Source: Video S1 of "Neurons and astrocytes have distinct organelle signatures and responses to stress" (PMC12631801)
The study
The authors label six organelles at once in live primary rat cortical neurons and astrocytes, grown as separate cultures, and compare the organelles by multispectral confocal microscopy.

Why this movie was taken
It appears to be a basic side-by-side view of the two cell types, probably untreated or vehicle controls. Left is probably the neuron and right the astrocyte; panels are unlabelled. Markers used: Mito-GFP (mitochondria), Lamp1-mTurquoise (lysosomes), mOrange2-SKL (peroxisomes), Venus-SiT (Golgi), mApple-Sec61 (ER), BODIPY 665 (lipid droplets). No colour key is given; green is probably mitochondria, cyan lysosomes, yellow Golgi, orange peroxisomes. The first frame shows green alone, the last several colours, so channels are switched during the movie. Single z-plane, unmixed and deconvolved, one frame per 5 s; clock 0:00 to 4:55 min. Scale bar 5 µm.

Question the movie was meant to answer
How do the shape, arrangement and movement of the labelled organelles, and the overall cell appearance, compare between the two cells?

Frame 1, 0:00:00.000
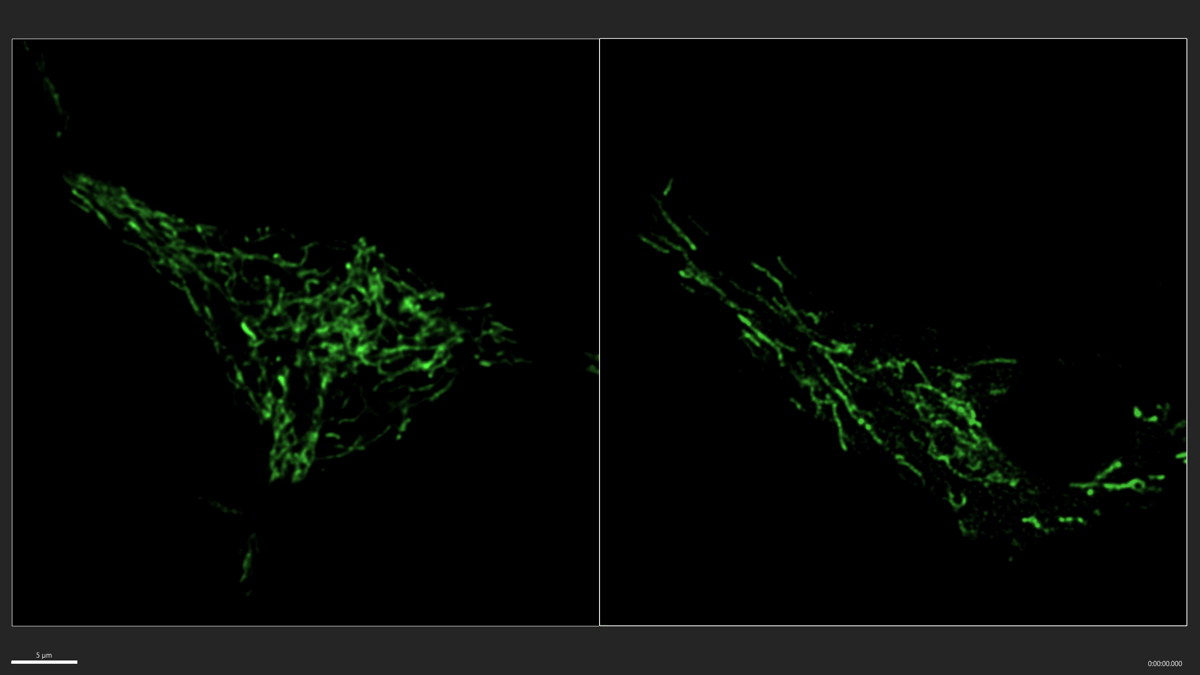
Two cells, probably a cortical neuron and an astrocyte grown in separate cultures, are being compared through the organelles that divide up their work. Mitochondria make ATP and buffer calcium, the ER and Golgi make and sort proteins and lipids, lysosomes degrade cargo, and peroxisomes and lipid droplets process and store fatty acids. In other work, motors carry these organelles along microtubules, and mitochondria also fuse, divide and contact the ER. The experiment asks whether each cell type arranges and moves this set differently, apparently without stress.

Only the mitochondria, probably reported by Mito-GFP, are shown so far. In the probable neuron they crowd the cell body as a dense mesh of thin, winding tubules, then line up in bundles where the body tapers into processes, probably following microtubules; a few continue in the processes beyond. The probable astrocyte holds a sparser set, mostly separate rods along its long axis, with a tangle deeper in the cell. The large mitochondria-free area beside that tangle could be the nucleus or space outside the cell.

Long tubules in both cells argue against wholesale fragmentation, as expected of unstressed cells. Gaps between rods may be tubules leaving the single plane, and one frame cannot show movement.

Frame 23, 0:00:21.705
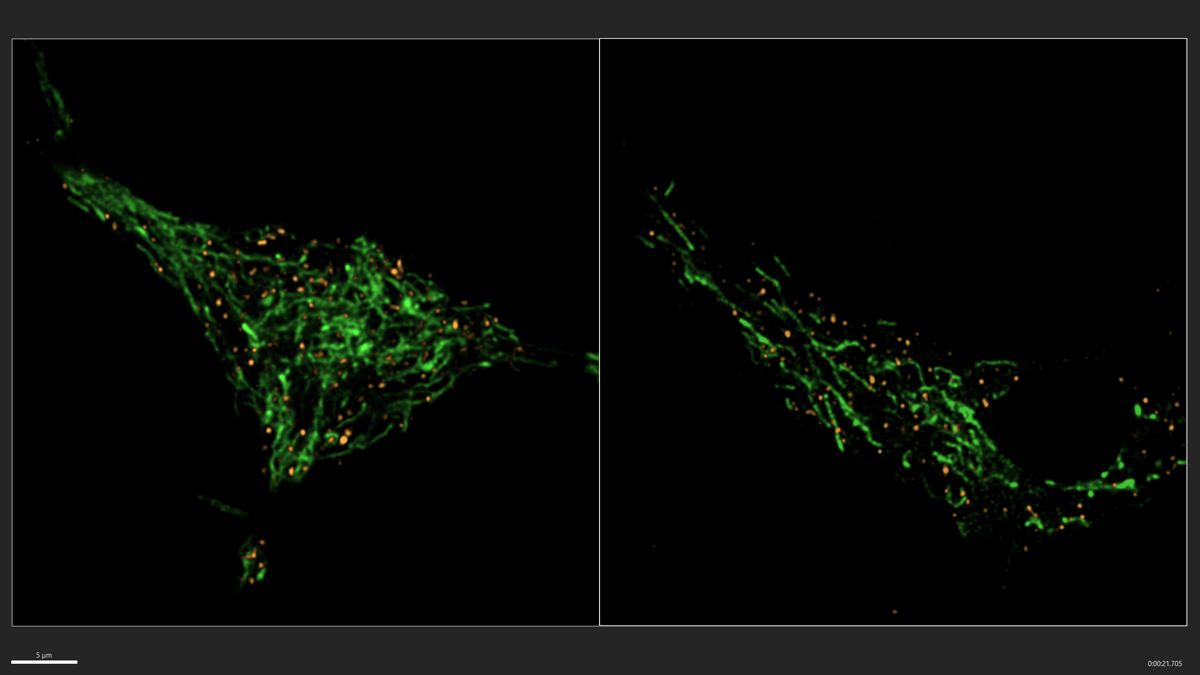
Both cells keep their mitochondrial layout over these 22 seconds while individual tubules bend and shift. In the neuron the main bundles and the bright rod beside the mesh stay in place, but its Mito-GFP signal rises across the whole cell during the first 10 to 15 seconds, so fine tubules come into view together in the cell body, the thin process and the lower neurite fragment. Transport could not fill so many places at once. A small focus change or a change in mitochondrial signal is likelier, and the astrocyte shows no such rise. Most of the network is therefore probably held in place, by crowding or tethering, rather than travelling.

Peroxisomes, probably reported by mOrange2-SKL, are now shown too; their sudden appearance in both cells is a channel being switched on, not new organelles forming. Both cells hold them as separate small puncta scattered through the cytoplasm and into the processes, with few clusters. That spread would put fatty acid breakdown and peroxide handling close to mitochondria, which in other work finish oxidizing the shortened fatty acids, though nearness here does not prove contact. Peroxisomes also avoid the astrocyte's large empty area, which fits a nucleus but does not exclude space outside the cell.

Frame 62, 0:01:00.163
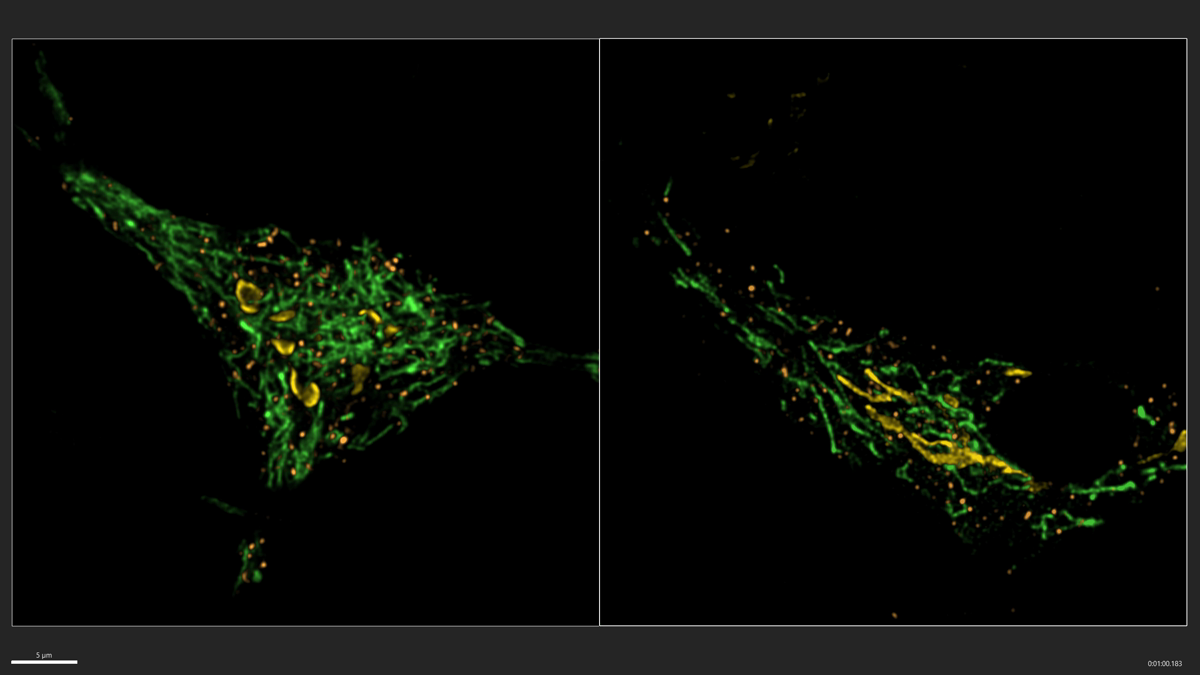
The Golgi, probably reported by Venus-SiT, is now shown as well, and it is organised differently in the two cells; its abrupt appearance at 0:46 is again a channel being switched on. The neuron has several compact, curved or cup-like pieces spread through the cell body among the mitochondria. The astrocyte has long ribbons stretched along the cell axis, running up to the large empty area, with smaller pieces elsewhere on its rim. Golgi membranes usually gather near the nucleus on microtubules, so this strengthens the nuclear reading of that area without proving it. The neuron's pieces may be parts of one ribbon joined outside the plane.

Before that, the neuron's mitochondria dim everywhere to little over half their signal, lowest around 0:36 to 0:40, and recover by about 0:55 in the same layout. The finest tubules drop out most and the thin process nearly empties. The peroxisomes do not dim with them, nor do the astrocyte's mitochondria. The network was therefore not dismantled; a passing fall in mitochondrial signal fits better than a depth shift.

Once visible, the Golgi holds its place for about 14 seconds, while mitochondrial tubules bend around it and many peroxisomes change position. That fits an anchored sorting station among more mobile organelles.

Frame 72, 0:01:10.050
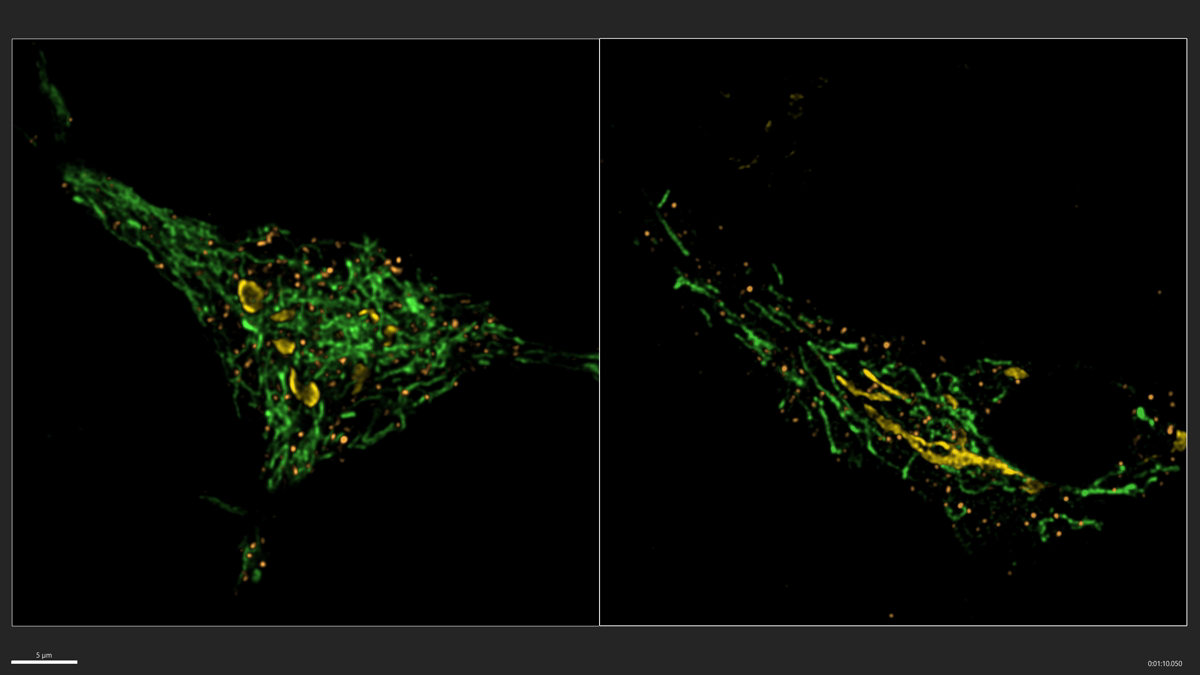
The astrocyte keeps remodelling its mitochondria around a largely steady Golgi, with no sign of either network breaking up. Beside the empty area, mitochondrial tubules curl and change their loops within five to ten seconds, and the rods along its lower edge shift against each other. Motor pulling and cytoskeletal movement probably drive this, but crossings and gaps in one plane cannot establish fusion or division. The main Golgi ribbons hold their course, while the small upper piece broadens and a thin strip on the far side fades, probably by tilting or leaving the plane.

Faint mitochondrial flecks and peroxisomes along the upper edge suggest that thin cytoplasm encloses the empty area, which further favours a nucleus.

The neuron's Golgi pieces and main mitochondrial bundles barely move, and only fine tubules and some peroxisomes shift. Its crowded cell body may limit large displacements, though the density also makes small ones harder to see. Most peroxisomes in both cells stay local, with no clear long-distance run.

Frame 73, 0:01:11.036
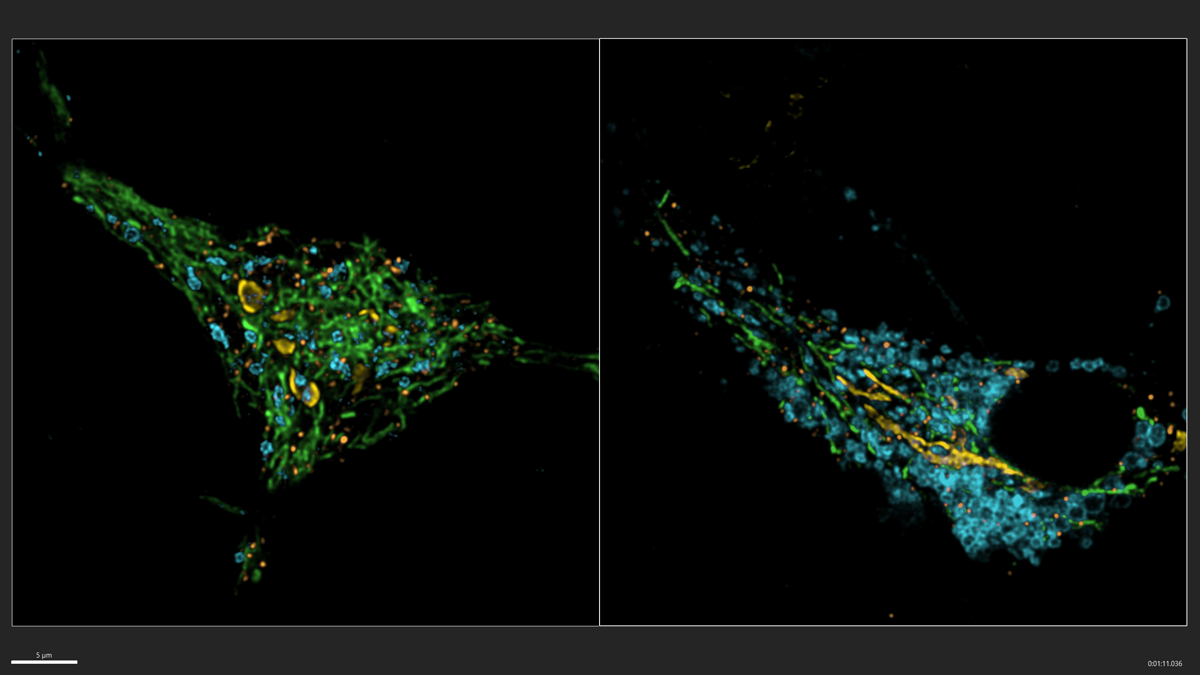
The astrocyte turns out to hold far more lysosomal membrane than the neuron. Lysosomes, probably reported by Lamp1-mTurquoise, are now shown as well; their sudden appearance is a channel being switched on. Lamp1 sits in the limiting membrane, so many appear as rings, roughly 1 µm or more across, around an unlabelled lumen. One ring at the astrocyte's lower margin is conspicuously large, about 2 µm across. Lysosomes pack the astrocyte's cytoplasm between mitochondria and Golgi ribbons, especially below the ribbons, where mitochondria looked sparse, and cover roughly four times as much of the plane as in the neuron. The neuron has separate rings and small clusters threaded through its mitochondrial mesh and into its processes.

This could reflect greater degradative and endocytic capacity in the astrocyte, but Lamp1 also marks late endosomes, and its overexpression can enlarge these compartments. Ring number does not measure degradation.

Lysosomes line the rim of the astrocyte's empty area, including its thin upper edge, making a nucleus the best reading. Fine mitochondria look reduced there because the lysosome signal covers them; this is the same 5-second time point as before, so no organelle can have moved.

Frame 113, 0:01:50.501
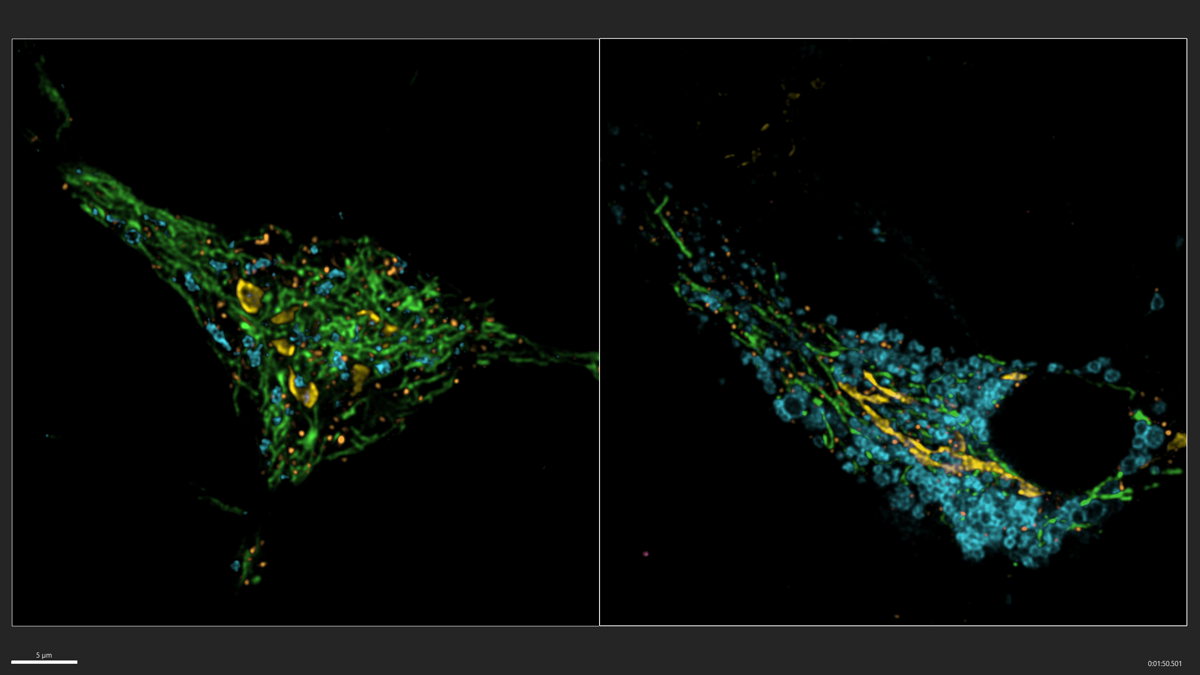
The astrocyte keeps its lysosomes crowded in the same regions over these 39 seconds, while individual compartments jostle and swap neighbours. The dense cluster below the Golgi ribbons persists without scattering, probably because packing and short-lived motor attachments allow mostly local movement. The large ring at the lower margin, about 2 µm across and already present when lysosomes were first shown, gains a crisper outline and darker lumen within about ten seconds as smaller neighbours separate from it, and then stays. The sharpening needs no new fusion or swelling: one large lysosome or late endosome coming squarely into the plane would look the same. Rings around the nucleus also rearrange, and others become clearer along the lower margin, so some depth change is likely.

Astrocyte mitochondria bend through this crowd and realign below the nucleus, while the Golgi ribbons change only in fine outline. The neuron's lysosomes mostly stay in small groups within the mitochondrial mesh, and its Golgi pieces hold position. Neither cell shows wholesale fragmentation or directed redistribution, consistent with a steady state of local motion.

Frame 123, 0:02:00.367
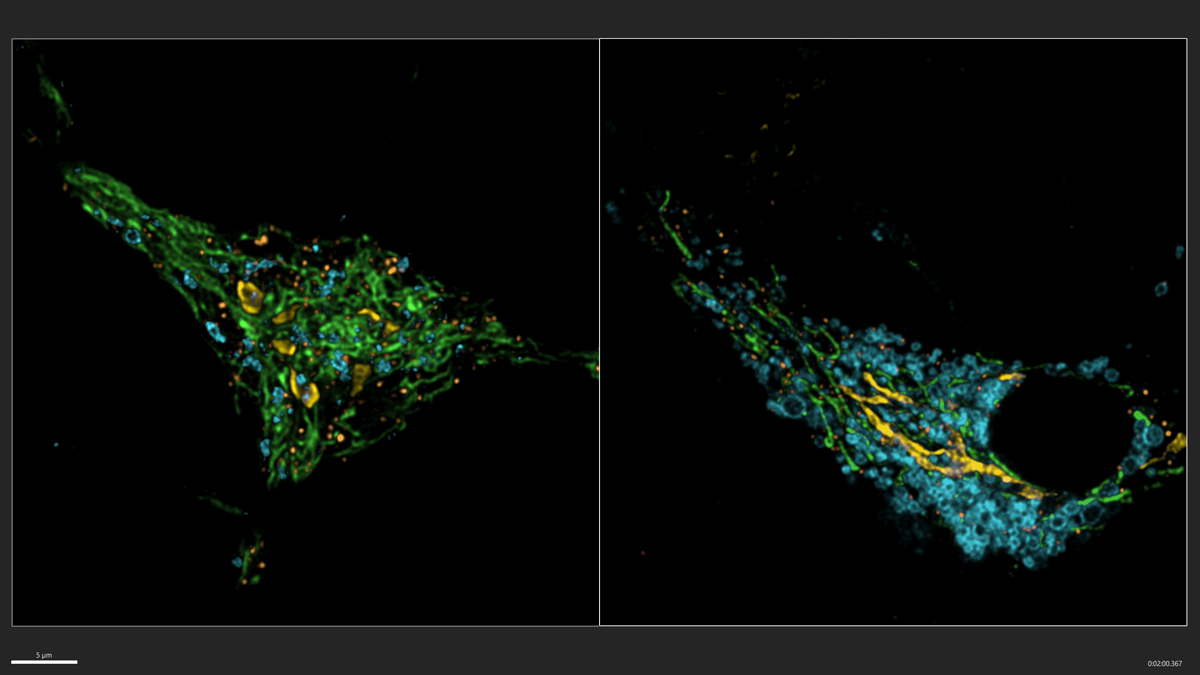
The astrocyte continues its local reshuffling over these ten seconds, with no new channel and no net redistribution. Its conspicuous large lysosomal ring keeps its place at the lower edge with an open, dark lumen, only flattening slightly as the smaller lysosomes attached to its side draw out. A compartment that holds its size and position for so long is probably confined at the cell edge, perhaps tethered to its neighbours, rather than in the middle of fusing or being released.

A thin Golgi strip on the far side of the nucleus comes back into view, supporting the earlier guess that it had left the plane. The main ribbons hold their course. Mitochondria between the upper ribbons and nucleus now show longer, branching profiles among the lysosomes, probably by bending into the plane, though fusion is not excluded.

The neuron's Golgi and mitochondrial bundles stay fixed, with only small shifts among lysosomes and peroxisomes.

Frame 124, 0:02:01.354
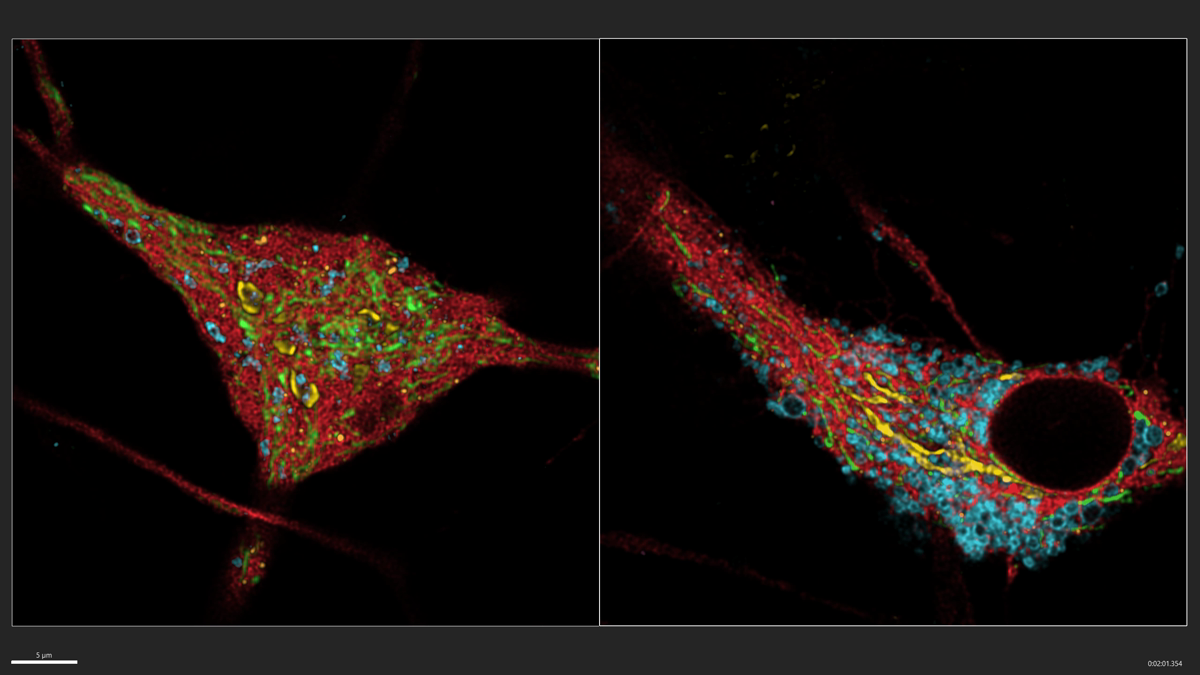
The ER ties each cell's scattered organelles into one continuous cytoplasm. Probably reported by mApple-Sec61, it is now shown for the first time; its abrupt appearance is a channel being switched on at an unchanged time point.

In the astrocyte, ER membrane closes as a thin ring around the large empty area. This is the nuclear envelope, which is continuous with the ER, so that area is the nucleus. ER also runs densely along the main process and around the Golgi, and a fine ER thread leads away from the nuclear end of the cell with a lone lysosome far out along it. The ER shows less among the packed lysosomes, where they may displace or simply overlay it.

The neuron's ER is a fine, dense mesh filling the cell body and processes, suiting protein and lipid synthesis and calcium storage. It shows no nuclear ring, so this plane probably misses most of the nucleus; a dim patch low in the cell body could be its edge. The lower neurite fragment now joins the cell body, while a faint nearby mitochondrial streak lies in a separate neurite crossing it.

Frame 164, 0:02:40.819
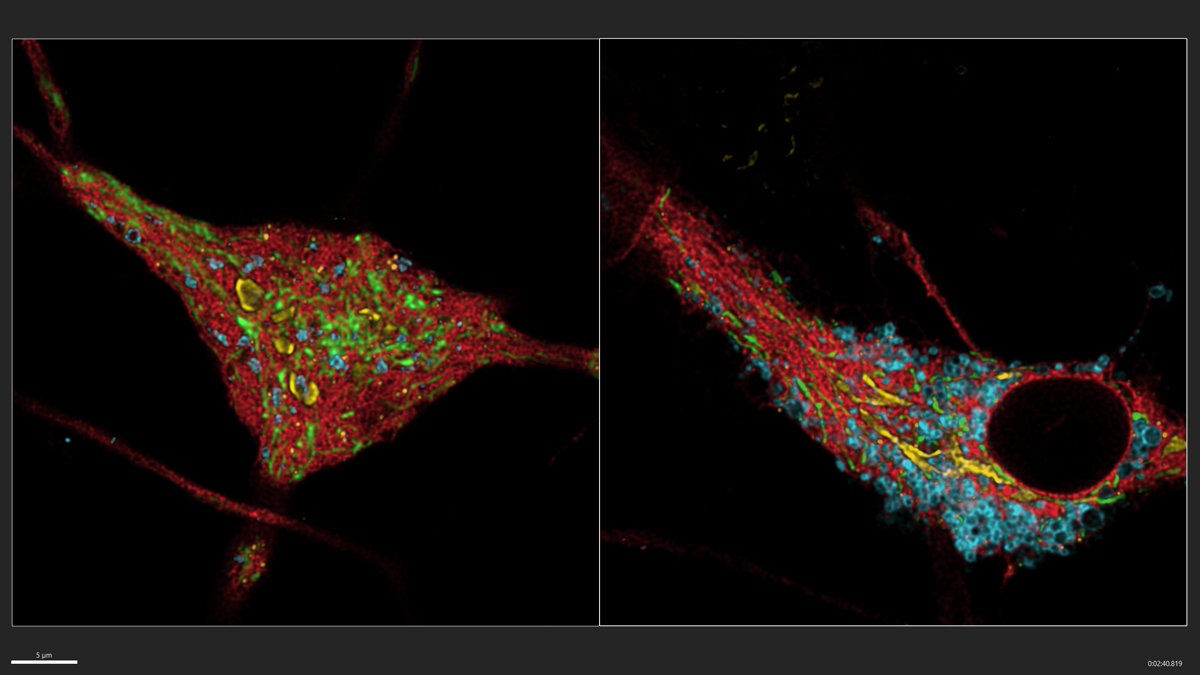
Both cells hold their overall organelle plan over these 39 seconds, and the ER stays a continuous network through which the smaller organelles shift. The astrocyte's nuclear envelope keeps its smooth oval outline, with its area steady to within about 2%, probably stiffened by the lamina, while lysosomes jostle against it. ER threads stay aligned along its main process, probably on microtubules, and nearby mitochondrial rods slide and bend in the same direction. The Golgi ribbons keep their course.

A large lysosomal ring on the astrocyte's lower margin, well away from the nucleus, stays put for over half a minute and then loses its outline within about five seconds, leaving only a small, dim profile. Exocytosis or collapse is possible, but leaving the plane is as likely. Because the nucleus and Golgi look unchanged, the vesicle itself would have tilted or sunk, not the whole cell.

In the neuron, the dim ER-poor patch low in the cell body persists throughout, a little less distinct near the end. A lasting gap of this kind fits the edge of the nucleus just outside the plane. The large Golgi cup nearby reads for moments as two pieces with lysosomes between them.

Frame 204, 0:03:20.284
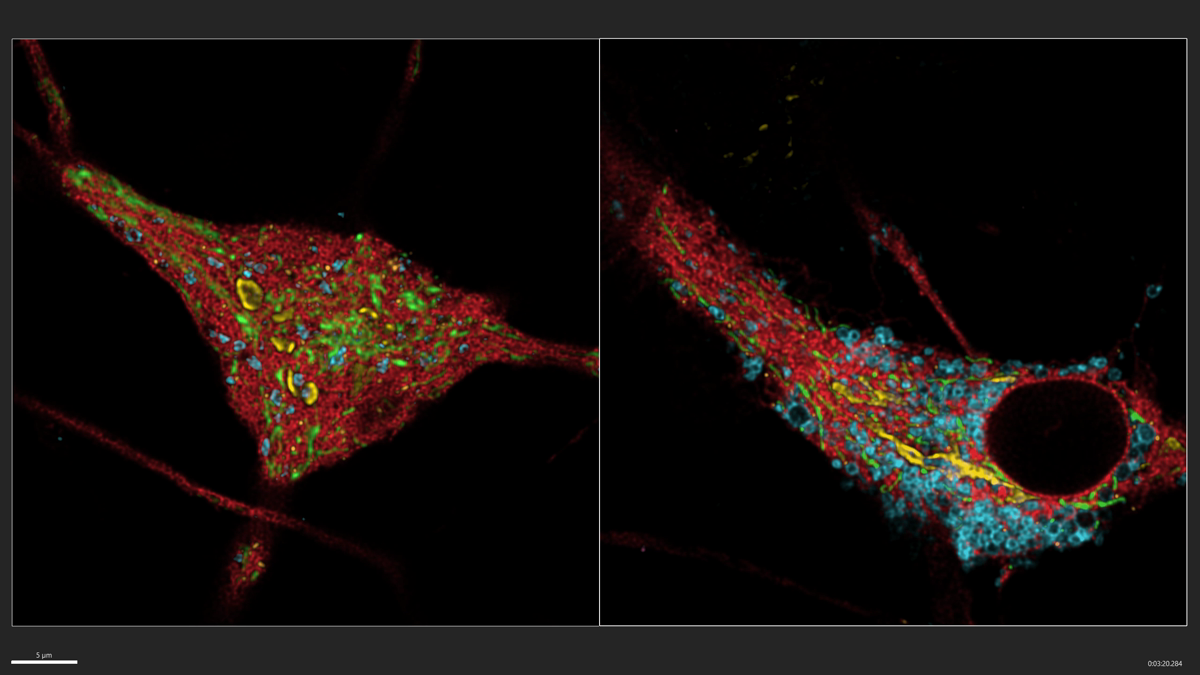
The astrocyte's large lysosomal ring is back on its lower margin about ten seconds into this interval, at nearly the spot where it vanished, and it then stays. Return of the same compartment makes its earlier loss by exocytosis or collapse unlikely and favours a vesicle held in place near the cell edge that drifted out of the plane and back.

More lysosomal rings also become visible along the astrocyte's main process, where ER had dominated; the labelled area there roughly doubles. Outward transport by motors is possible, but no individual ring makes a traceable long run, and a depth shift could expose them too. The packed cluster below the nucleus persists. The upper Golgi ribbon opens into a looped outline while the lower one keeps its course, running unbroken to the nucleus.

In the neuron, the ER-poor patch low in the cell body stays in place, again as expected of a nuclear edge. The large Golgi cup alternates between one open cup and two adjacent pieces, with lysosomes lying between them, probably different cuts through a curved membrane rather than fragmentation.

